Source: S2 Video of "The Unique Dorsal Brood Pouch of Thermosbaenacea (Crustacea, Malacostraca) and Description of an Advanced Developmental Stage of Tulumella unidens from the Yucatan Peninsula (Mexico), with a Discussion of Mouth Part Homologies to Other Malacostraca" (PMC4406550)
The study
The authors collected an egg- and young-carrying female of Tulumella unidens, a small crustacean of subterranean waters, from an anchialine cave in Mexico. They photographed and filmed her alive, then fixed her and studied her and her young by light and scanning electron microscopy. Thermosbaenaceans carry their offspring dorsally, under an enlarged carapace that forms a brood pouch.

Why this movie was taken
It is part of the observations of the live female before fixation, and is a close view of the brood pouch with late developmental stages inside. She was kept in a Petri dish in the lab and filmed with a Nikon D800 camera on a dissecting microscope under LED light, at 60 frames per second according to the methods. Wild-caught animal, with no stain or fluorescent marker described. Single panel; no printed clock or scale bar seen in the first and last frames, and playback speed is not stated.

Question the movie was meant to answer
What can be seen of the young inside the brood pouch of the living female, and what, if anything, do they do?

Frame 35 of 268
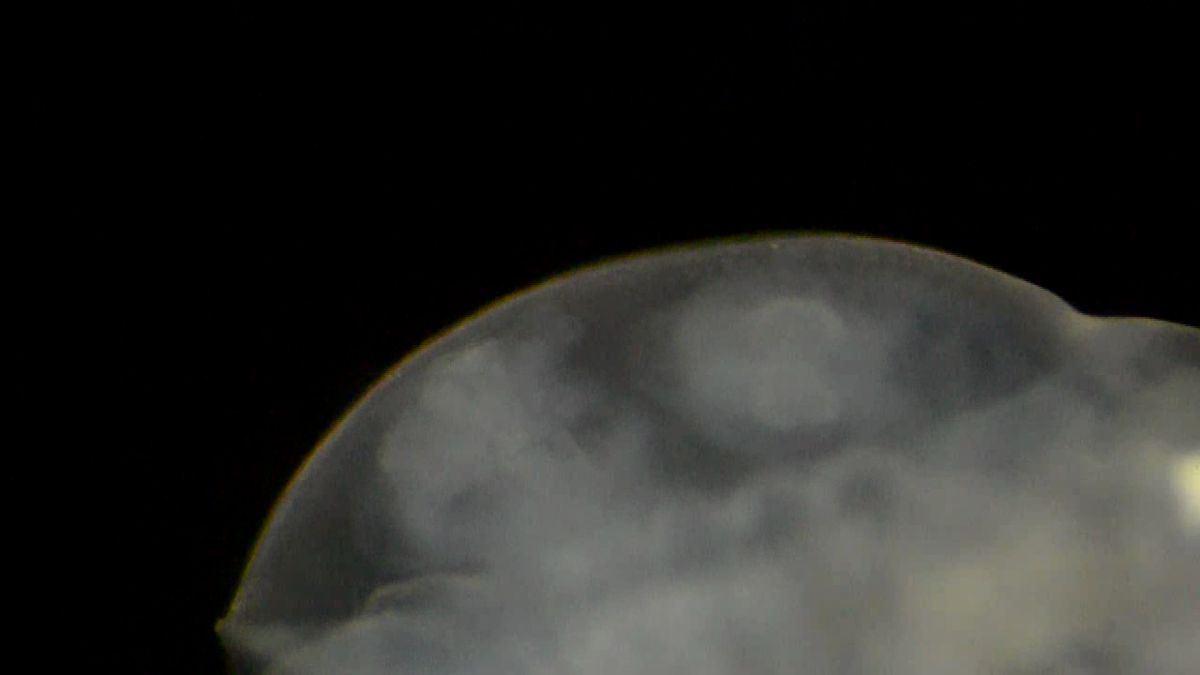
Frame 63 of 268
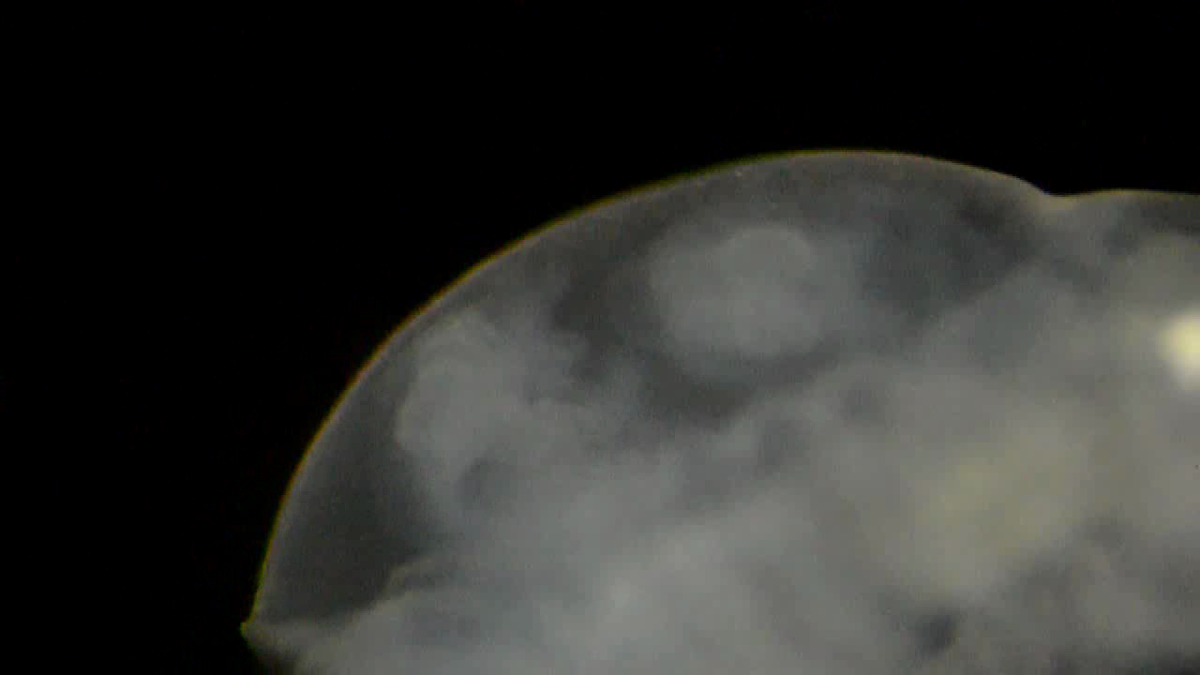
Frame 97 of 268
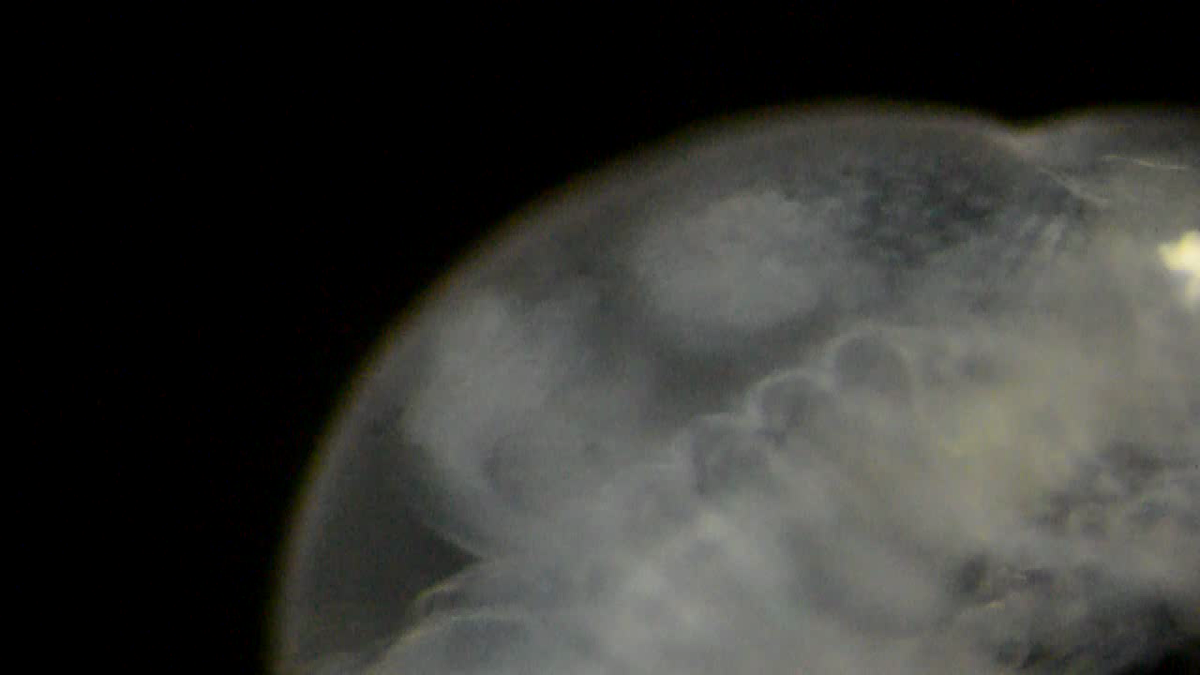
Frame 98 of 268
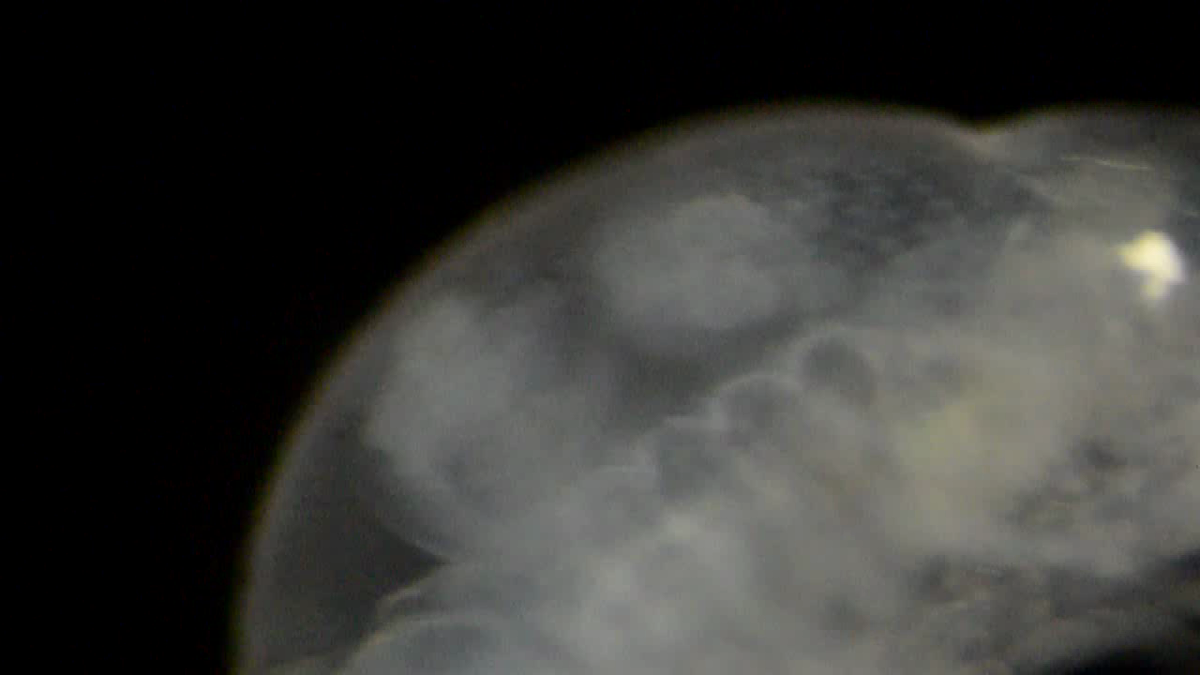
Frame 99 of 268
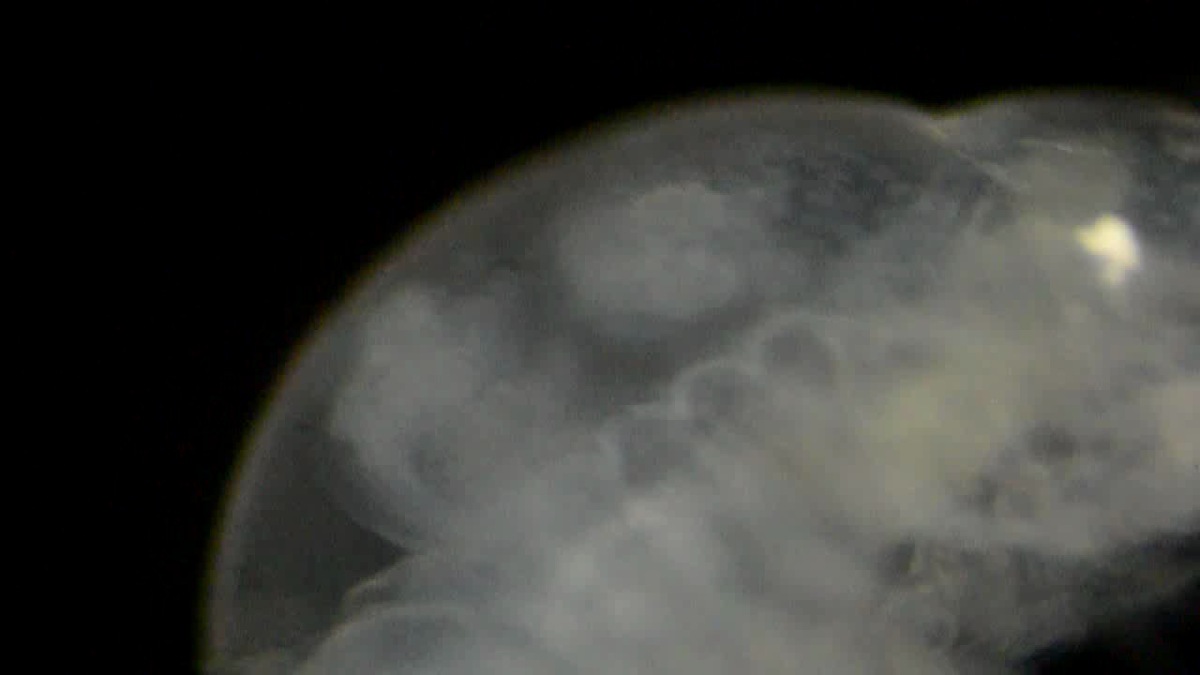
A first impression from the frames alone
Rear young appears to unbend and curl again inside the pouch. Between about frames 63 and 77 the lower body of the rear young slims and extends toward the mother's back. The dense knobbly end keeps its place and the carapace rim is still sharp. By about frames 107 to 115 the body is rounded again around a dark hollow. The mother's tilt moves everything together and does not predict this change. Muscular flexion is the simplest inference and would mean the young can move before release. The return overlaps a focus change, so only the unbending is well supported. A second, overlapping young or a passive swing remains possible.

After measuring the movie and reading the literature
Brooded young unbends and curls inside its mother
A young cave crustacean still inside its mother's back pouch stretches out its hind body and curls it up again once in this clip, a movement the authors of the paper already reported, citing this same video.

First, what could not be tested: muscle action cannot be seen, a roll out of the image plane cannot be excluded in one view, and no focus series exists. Only one full cycle, in one of the two young followed in this clip, was found.

Thermosbaenaceans carry their young in a dorsal pouch under the carapace. In this live female the rear young is rounded around a dark hollow at frames 55-63, a thin two-edged stalk by frames 68-78, and rounded again by frames 98-115.

I registered frames on the carapace rim to remove the mother's tilt. My first measure, the gap between rim and young, rose and partly returned. It crosses the head, however, and the head itself moves about 30 px sideways and 20 px vertically at frames 62-68. So the reader's statement that the knobbly end keeps its place is wrong, and that gap does not prove bending; gaps at three lower rows did not return.

I therefore measured the lower outline relative to the young's own head. The offset is 57-61 px in frames 40-60, falls to 15-20 px at frames 68-71, and is 52-58 px at frames 98-110. Heavy blur changes it by at most 7 px, and the head outline does not rotate in the image. The body really changes shape. Unbending is complete before the rim blurs. The return starts by frames 73-76, but the noisy values of 30-51 px in frames 78-96 and the refocusing leave its course uncertain.

A released young in S5 curls from 704 to 367 px and re-extends to 721 px, and a half-released one in S3 swings its tail. That is 2 of 4 other movies, but both young are wholly or partly outside. Inside the pouch, 0 of 2 movies (S1, S4) showed it at coarse sampling. All belong to one brood.

Active flexion of the hind body is the best reading, about 90% likely. A passive swing is the main rival, because an abrupt image shift comes at frames 61-63. Earlier tilt without shape change argues against it, as do other image shifts without unbending.

The finding is not new. The paper says the young in the pouch moved 'by flipping slowly the hind body up and down', citing Fig 1F and this video, and Fig 1F shows such a sequence, though I did not match it to exact frames. Figures 2, 3, 5 and 6 show only fixed material. My searches found no other report in thermosbaenaceans. All that is added is a measured trace of one cycle.

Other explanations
Passive swing, or roll out of the image plane, after an abrupt shift of mother or dish (about 6%). For: the shift at frames 61-63 comes just before or with the head displacement of frames 62-68. Against: about 10 degrees of earlier tilt left the head-centred offset at 57-61 px in frames 40-60, and the head outline does not rotate in-plane. Out-of-plane roll cannot be tested in a single view.
Two overlapping young at different depths (about 3%). For: 12 young share the pouch. Against: the stalk is continuous with the head mass and appears while the rim is sharp. A focus series, the decisive test, does not exist.
Focus artefact (about 1%). Against: blur control of at most 7 px on the head-centred measure; unbending finishes by frame 70, before rim blur from about frame 78.

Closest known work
PMC4406550 (opened): same movie, female and behaviour, in words and as a figure; it gives no measurement in the passages read. What is left as new is only a measured trace of one cycle. PMC12481149 (opened for brood passages): genome note mentioning the dorsal pouch; no movement of young in the passages found. PMC4395428 (not opened, abstract): movement of brooded oyster offspring, a distant parallel. PMC3335405 (not opened, abstract): structure of isopod marsupial stages. The correction PMC4503714 could not be opened.

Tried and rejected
Rim-to-young gap at y=420 as proof of unbending: rejected because it mostly records the shift of the head, and replaced by the head-centred offset. Rows y=540-550: rejected because the mother's back enters them. Head mass as an unmoving anchor: rejected, it moves. A second full cycle in frames 115-268 was sought by eye and not found, but much of it is out of focus. Rim fits after frame 100 are looser, about 2 px.

